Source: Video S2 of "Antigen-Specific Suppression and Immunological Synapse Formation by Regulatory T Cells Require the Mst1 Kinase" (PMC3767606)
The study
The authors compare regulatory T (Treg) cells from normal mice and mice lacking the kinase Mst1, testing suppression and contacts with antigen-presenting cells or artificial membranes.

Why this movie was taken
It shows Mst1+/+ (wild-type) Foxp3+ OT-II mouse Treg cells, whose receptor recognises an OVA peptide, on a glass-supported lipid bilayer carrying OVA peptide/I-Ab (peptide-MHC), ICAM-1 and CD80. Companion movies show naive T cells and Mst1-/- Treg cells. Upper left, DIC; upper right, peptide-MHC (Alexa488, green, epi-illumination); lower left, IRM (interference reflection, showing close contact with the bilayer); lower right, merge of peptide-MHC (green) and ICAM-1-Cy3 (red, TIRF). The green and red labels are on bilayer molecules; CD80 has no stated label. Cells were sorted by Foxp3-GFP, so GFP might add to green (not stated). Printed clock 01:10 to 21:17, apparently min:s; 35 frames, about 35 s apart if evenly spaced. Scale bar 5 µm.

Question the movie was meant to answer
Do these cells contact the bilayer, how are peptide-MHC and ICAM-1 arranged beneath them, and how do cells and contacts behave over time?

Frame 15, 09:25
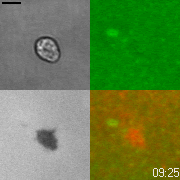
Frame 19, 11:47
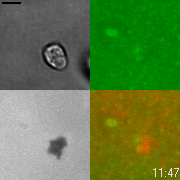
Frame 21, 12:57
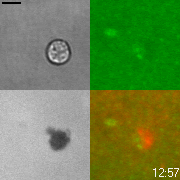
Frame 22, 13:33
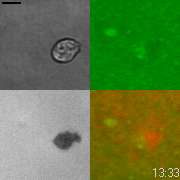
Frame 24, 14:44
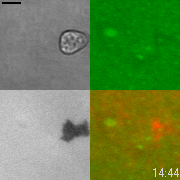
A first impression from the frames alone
Long-lived abandoned peptide-MHC deposit that partly dims, then persists without ICAM-1. After the cell departs, the cluster dims between 08:14 and 09:25 and then stays compact for about twelve minutes with no cell over it. A faint IRM mark lies there in several frames, and ICAM-1 shows no matching enrichment. Free ligand in a fluid bilayer should spread away, as ICAM-1 does. Inference: the early loss may be ligand that was released or dragged away, and the stable remainder may be held by shed receptor-bearing membrane or stuck to the substrate. Receptor-bearing vesicles left by other T cells are known; a Treg leaving most of its cluster on the surface could affect later antigen presentation there.

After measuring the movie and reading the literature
Departing regulatory T cell abandons its antigen cluster
In the one regulatory T cell filmed, most of the antigen complexes gathered under the cell stayed behind when it crawled off, as a patch that did not measurably spread for twelve minutes; shed cell membrane, as known from helper T cells, could explain this but was not tested.

The tests that would identify what holds the patch (TCR or membrane stain, photobleaching, null ligand) cannot be run on this file, and the other movies cannot test repetition: the naive cell stays on its cluster and the Mst1-/- cell makes none. Everything below concerns one wild-type Treg.

The observation is real. The cell lands, gathers labelled peptide-MHC into a central cluster, breaks symmetry and crawls off; the cluster does not follow. As close contact leaves between frames 12 and 14 (coverage 0.51, 0.05, 0), peak brightness falls to 0.65-0.69 of its earlier value, while summed signal keeps 0.74-0.86 depending on the measure. Fixed spots do not drop, so this is not focus or lamp. The spot first elongates, suggesting some ligand is pulled out and released, but no signal is seen under the departing cell.

What remains keeps its width from frame 15 to 35, with an apparent diffusion limit near 1e-4 um2/s. Its slow fading is compatible with bleaching. ICAM-1 there is within the spread of random sites. A faint interference mark, absent in frame 1, accompanies the patch in 21 of 21 frames.

The mechanism is undecided. I lean to shed or torn receptor-bearing membrane (about 60%), because helper T cells are known to leave such vesicles when synapses become motile (PMC6748831). Several measurements count against certainty. Two puncta left by the same cell at a second site persist with no interference mark, so the mark is found at 1 of 3 deposited spots. A cell-free spot in Video S3 has one. The fading of mark and fluorescence is only weakly related once the shared trend is removed. And the dye is on streptavidin, a multivalent linker, so a cell-made aggregate stuck to the support remains a serious rival (about 30%).

The source paper prints this event in Figure 4B at 6.5 and 9 min without commenting on the cluster left behind; the text describes motile synapses and partial pSMAC loss, and Figure S2 is an attachment count. Human Treg cultures have also been assayed for vesicle transfer to bilayer beads (PMC9203538). What is left as new is one live mouse Treg example of a known T-cell behaviour, and the proposed effect on later antigen presentation is untested.

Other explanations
1. Cell-driven aggregation of streptavidin/pMHC, stuck to the support without membrane: about 30%. For: multivalent label; second-site puncta persist without an IRM mark; immobile cell-free spots in S1 and S3, one with a mark. Against: a new IRM mark accompanies the large deposit.
2. Thin tether to the living cell: about 7%. For: a faint IRM strand at f14, also visible in Fig. 4B at 9 min (by eye). Against: the patch stays when the cell moves off in several directions and out of view.
3. Foxp3-GFP or debris: about 2%. No green excess under the cell.
4. Focus, bleaching or display artefact for the persistence or the step: about 1%. Fixed spots do not step. The slow later decline may be bleaching.

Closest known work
Nearest opened: PMC6748831. Human helper T cells that break symmetry leave TCR-positive ectosomes and anti-CD3 Fab trails tethered to the bilayer. Same: symmetry break and ligand left behind. Differs: Fab ligand, human helper cells, trails, and vesicles identified. Left as new: one mouse Treg example on pMHC, compact and followed for about 12 min.
PMC9203538 (opened): human Treg-enriched cultures were assayed for vesicle transfer to bilayer beads, TCR among the markers, with comparable CD63, CD81 and BST2 transfer to TH and CTL. I did not find a stated Treg TCR amount. Differs: no Treg deposit followed live.
PMC7614748 (opened): CTLs shed activated TCR in ectosomes. Differs: CTL on targets.
PMC3949170 (Choudhuri 2014): could not be opened; known only through citations.

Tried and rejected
Patch movement: shared stage drift. IRM mark as a separate object: channel offset explains it. Ligand carried under the cell: no excess found. GFP: none detectable. Focus or lamp step: fixed spots do not drop. Linked decay of IRM and green: failed after detrending. IRM mark at the second site: absent. Slow decline as dissociation: not separable from bleaching. One of the four fixed spots chosen could not be followed in f28-35 and was not used there.

